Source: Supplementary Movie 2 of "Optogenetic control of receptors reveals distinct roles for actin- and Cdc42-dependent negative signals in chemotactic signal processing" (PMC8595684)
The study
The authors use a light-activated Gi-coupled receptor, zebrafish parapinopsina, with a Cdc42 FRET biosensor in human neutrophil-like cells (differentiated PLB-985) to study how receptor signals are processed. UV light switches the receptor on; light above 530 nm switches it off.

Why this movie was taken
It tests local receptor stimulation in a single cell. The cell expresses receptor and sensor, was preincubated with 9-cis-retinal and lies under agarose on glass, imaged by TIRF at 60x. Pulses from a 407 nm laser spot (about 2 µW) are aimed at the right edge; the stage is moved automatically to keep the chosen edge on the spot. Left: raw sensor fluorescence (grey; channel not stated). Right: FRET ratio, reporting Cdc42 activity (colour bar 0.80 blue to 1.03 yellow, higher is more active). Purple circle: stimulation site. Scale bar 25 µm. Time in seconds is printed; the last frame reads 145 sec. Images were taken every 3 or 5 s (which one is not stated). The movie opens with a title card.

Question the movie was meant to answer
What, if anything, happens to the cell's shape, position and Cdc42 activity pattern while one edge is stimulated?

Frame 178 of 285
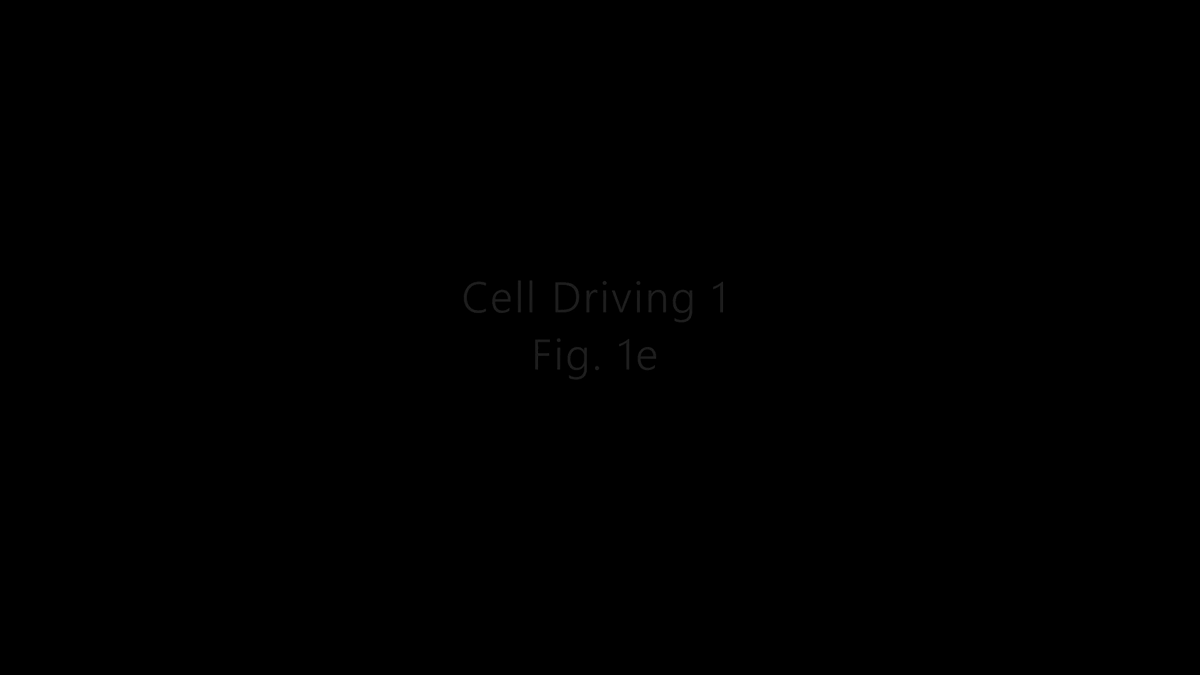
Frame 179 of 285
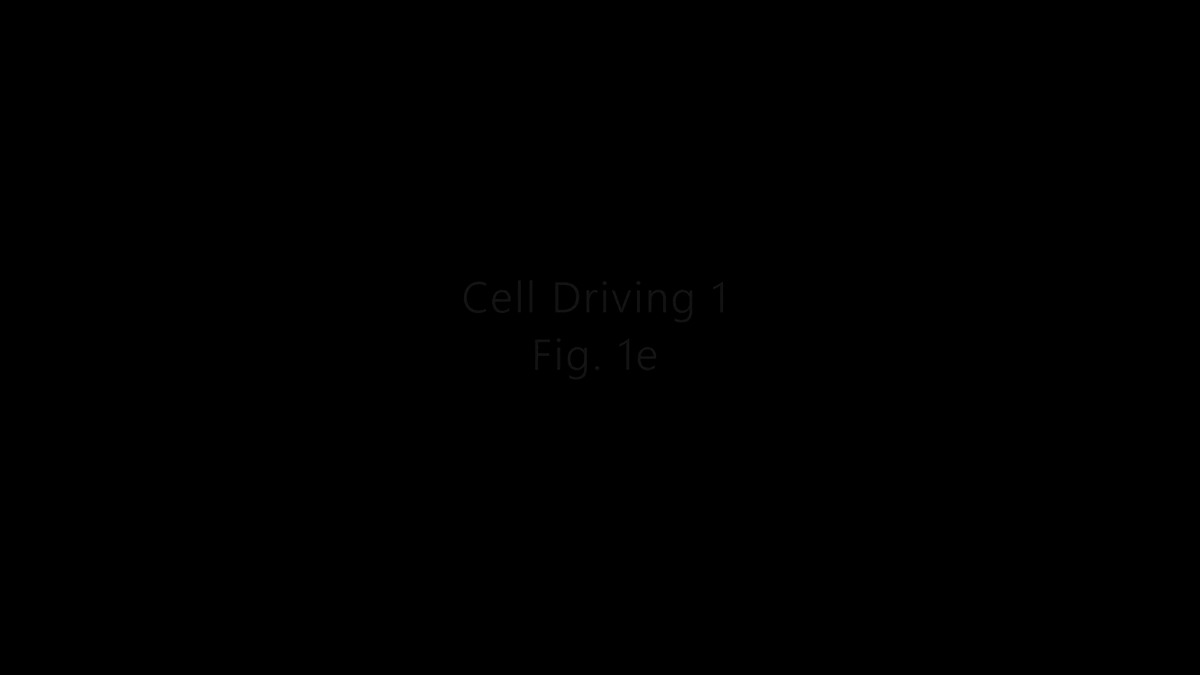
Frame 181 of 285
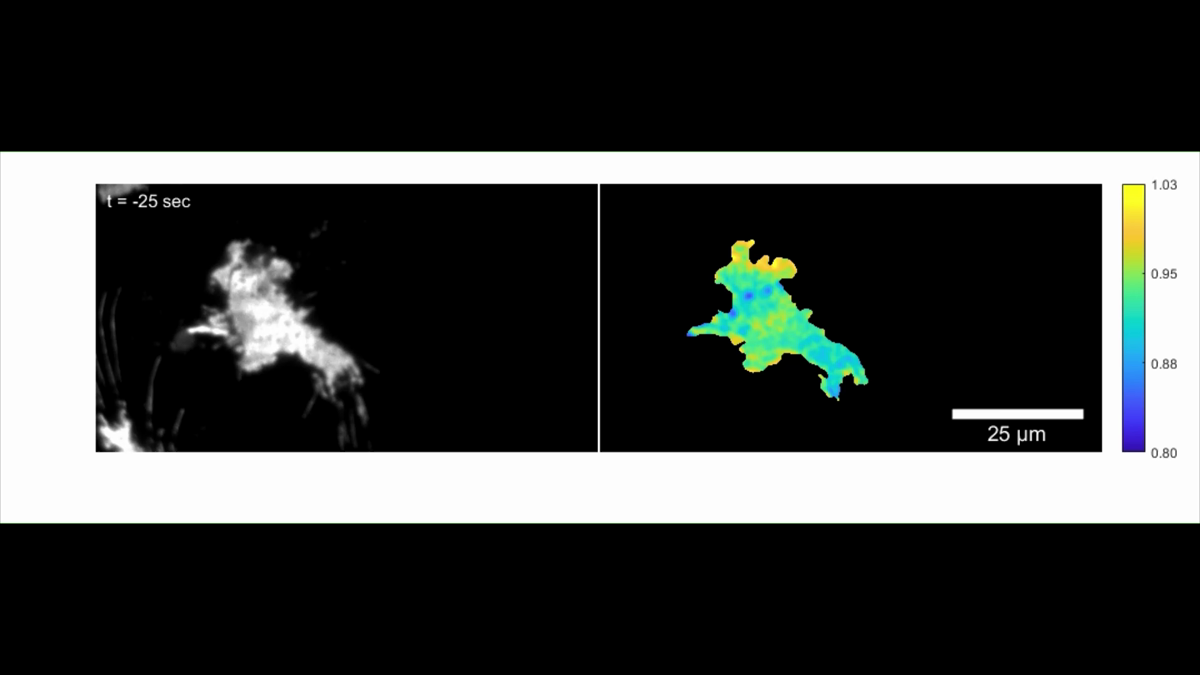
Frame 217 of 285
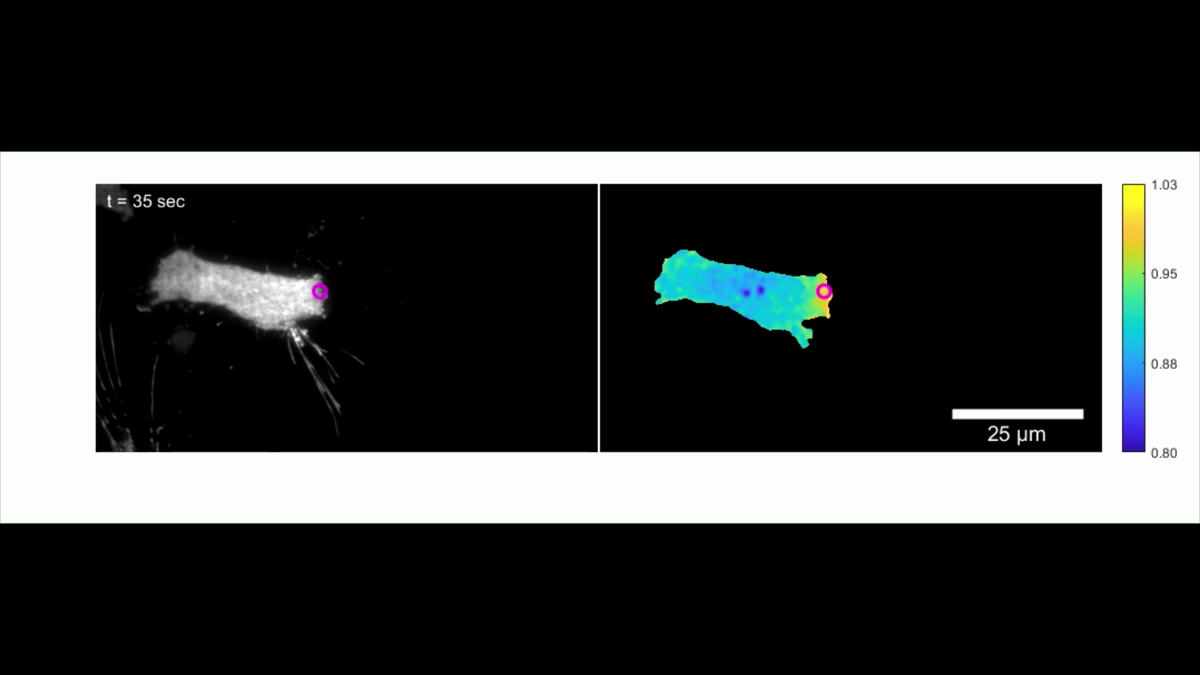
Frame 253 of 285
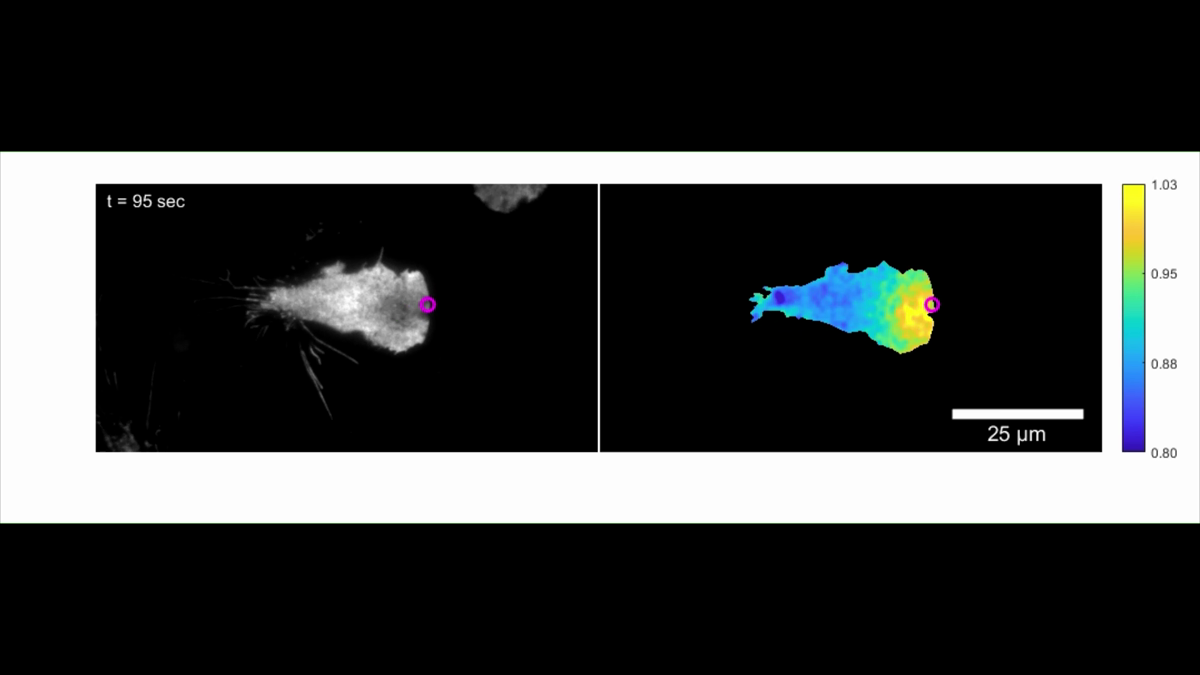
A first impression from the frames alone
A pair of low-ratio spots stays fixed to the glass while the cell moves over it, then fuses and is carried off by the tail. Seen: two compact minima are present from -25 s. Between -25 and 60 s they stay within roughly 1 µm of the same place relative to the glass, judged against the stationary round object and the old fibres. In that time the cell first shifts toward its old front and then reverses. The spots close from roughly 3.5 to 2.3 µm apart. By 75 s they appear as one elongated minimum, which then travels with the rear until 100 s and is not evident at 115 s. The stimulation circle moves across the same view, so they are probably not camera blemishes. Inference: they could be ventral adhesions or invaginations, an organelle or nuclear lobe pinned near the glass, or fluorescent debris under the cell that the retracting rear sweeps up. If cellular, they mark an anchored point that the cell pivots around before the uropod gathers it. None of the notes explains them.

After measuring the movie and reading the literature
Two glass-pinned low-ratio spots, later dragged tailward
In one neutrophil-like cell, two tiny spots that read as low Cdc42 activity stay almost fixed to the glass for over a minute while the cell moves and reverses over them, then become one patch that drifts toward the tail; what they are is untested, and odd fluorescence is at least as likely as truly low Cdc42.

The count is one cell, one pair of spots and one merging event. What the spots are cannot be tested here: the donor and acceptor images are not shown separately, the glass was not imaged before the cell, and there is no marker.

What is seen is solid. As this neutrophil-like cell abandons its old front and turns toward the light, two spots of low FRET ratio mark its underside. They are the two deepest interior minima in 17 of 18 time points from -25 to 60 s, about 7% below their surroundings and 1.4-2.0 µm wide. They are not camera dust: the stimulation circle travels 69 pixels while they stay, and there is no clear misregistration dipole.

They follow the glass more than the cell body. The left spot holds within about 0.2 µm and the right shifts about 0.9 µm, while the centroid moves 7 µm one way and 9 µm back. Far reference objects drift by several pixels, so finer claims are unsafe. From 65 s, not 75 s, one patch remains. It advances about 6 µm while the cell advances 14 µm, so it lags toward the tail rather than travelling with it, and is lost after 105 s.

The cause is open. My best reading, about 45%, is a pinned object with excess donor-band light or a trapped sensor pool. For it: freely diffusing sensor should erase such a dip in about a second (inference); the paper notes that dead-cell autofluorescence gives high donor and low ratio; and the right spot is brighter than all control positions. Against it: the left spot is not reliably brighter, dip depth does not grow where the cell is dimmer, and raw and ratio contrast do not covary. Clipping and a narrow brightness range weaken those null results without making them support.

The nearest known result is WASP foci in HL-60 cells under agarose, also stationary on the coverslip. They lose WASP toward the rear, whereas these spots persist until the rear reaches them. Genuine local Cdc42 inactivation is not excluded.

Fig. 1e displays the spots unmarked; the passages I read do not mention them. The only other TIRF ratio movie, one short recording, lacks them, and the test there recovers artificial dips of this size (30 of 30). The modest value is a caution: a compact ratio minimum need not mean low Cdc42.

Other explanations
A. Substrate-coupled ventral structure (WASP focus or invagination type), about 25%. For: WASP foci in HL-60 cells under agarose are stationary on the coverslip at minute scale despite cell displacement; PLB-985 is an HL-60 subline. Against: those foci prefer the front and lose WASP toward the rear, while these persist to the rear (bead-induced invaginations themselves do persist there); no known reason for a lower ratio. Untested: no marker.

B. Genuine local Cdc42 inactivation, about 15%. For: compact, persistent; the left spot lacks clear extra brightness. Against: must outpace membrane diffusion for over a minute (inference). Neutral: contrast is the same before and after stimulation begins (-7.6 to -7.3%; -6.5 to -6.8%).

C. Organelle or nuclear lobe carried with the cytoplasm, about 10%. Against: the spots stay while the centroid moves 7-9 µm. A pinned organelle falls under the best explanation.

D. Camera dust, misregistration, laser bleaching, about 5%. Against: present 25 s before stimulation and not camera-fixed; the ring around each spot reaches only +0.007 and +0.009, below the 99th percentile of the map (0.015), so no clear dipole; bleaching is one brief spot at the laser site. Low-ratio edges beside bright fibres at -25 to -10 s may be this kind.

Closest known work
Nearest: PMC8719638 (passages opened). Ventral WASP foci in HL-60 cells under agarose, by TIRF, are stationary on the coverslip at minute scale, depend on integrin adhesion and form at bead-induced invaginations. Same: closely related cell, same preparation, glass-fixed behaviour. Differs: protein foci rather than low FRET ratio; foci vanish toward the rear. Left as new: in 1 cell, glass-pinned FRET-ratio minima that become one patch and lag toward the tail.

PMC3174955 (passages opened): bacteria held at the neutrophil uropod; it cites beads transported there. Same: objects gathered at the rear. Differs: attached particles, no ratio signal.

PMC8595366 (keyword search inside): no match for puncta, spots, autofluorescence or low FRET.

PMC9941493 (abstract only): spatially varying autofluorescence affects FRET measurement; not neutrophils.

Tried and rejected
Camera blemish: rejected by circle motion. Field drift: small near the cell before 60 s, larger far away. Misregistration dipole: none clear. Added-light predictions: brightness excess in 1 of 2 spots; brightness scaling and raw-ratio covariation both null. Residue on vacated glass: none at the left site, right site uninformative. Tail-phase raw brightening: rejected, the tail is a narrow bright ridge. Texture sliding: the best shift varied in sign and zero shift still correlated 0.20-0.44, so it is not used as evidence. Movie 6 tests in checks used wrong kernel scales (a check's scale-bar reading failed, as did) and are discarded for a check. My first draft said the dips were strongest as the rear arrives; depth in a check does not show that, so it is withdrawn.

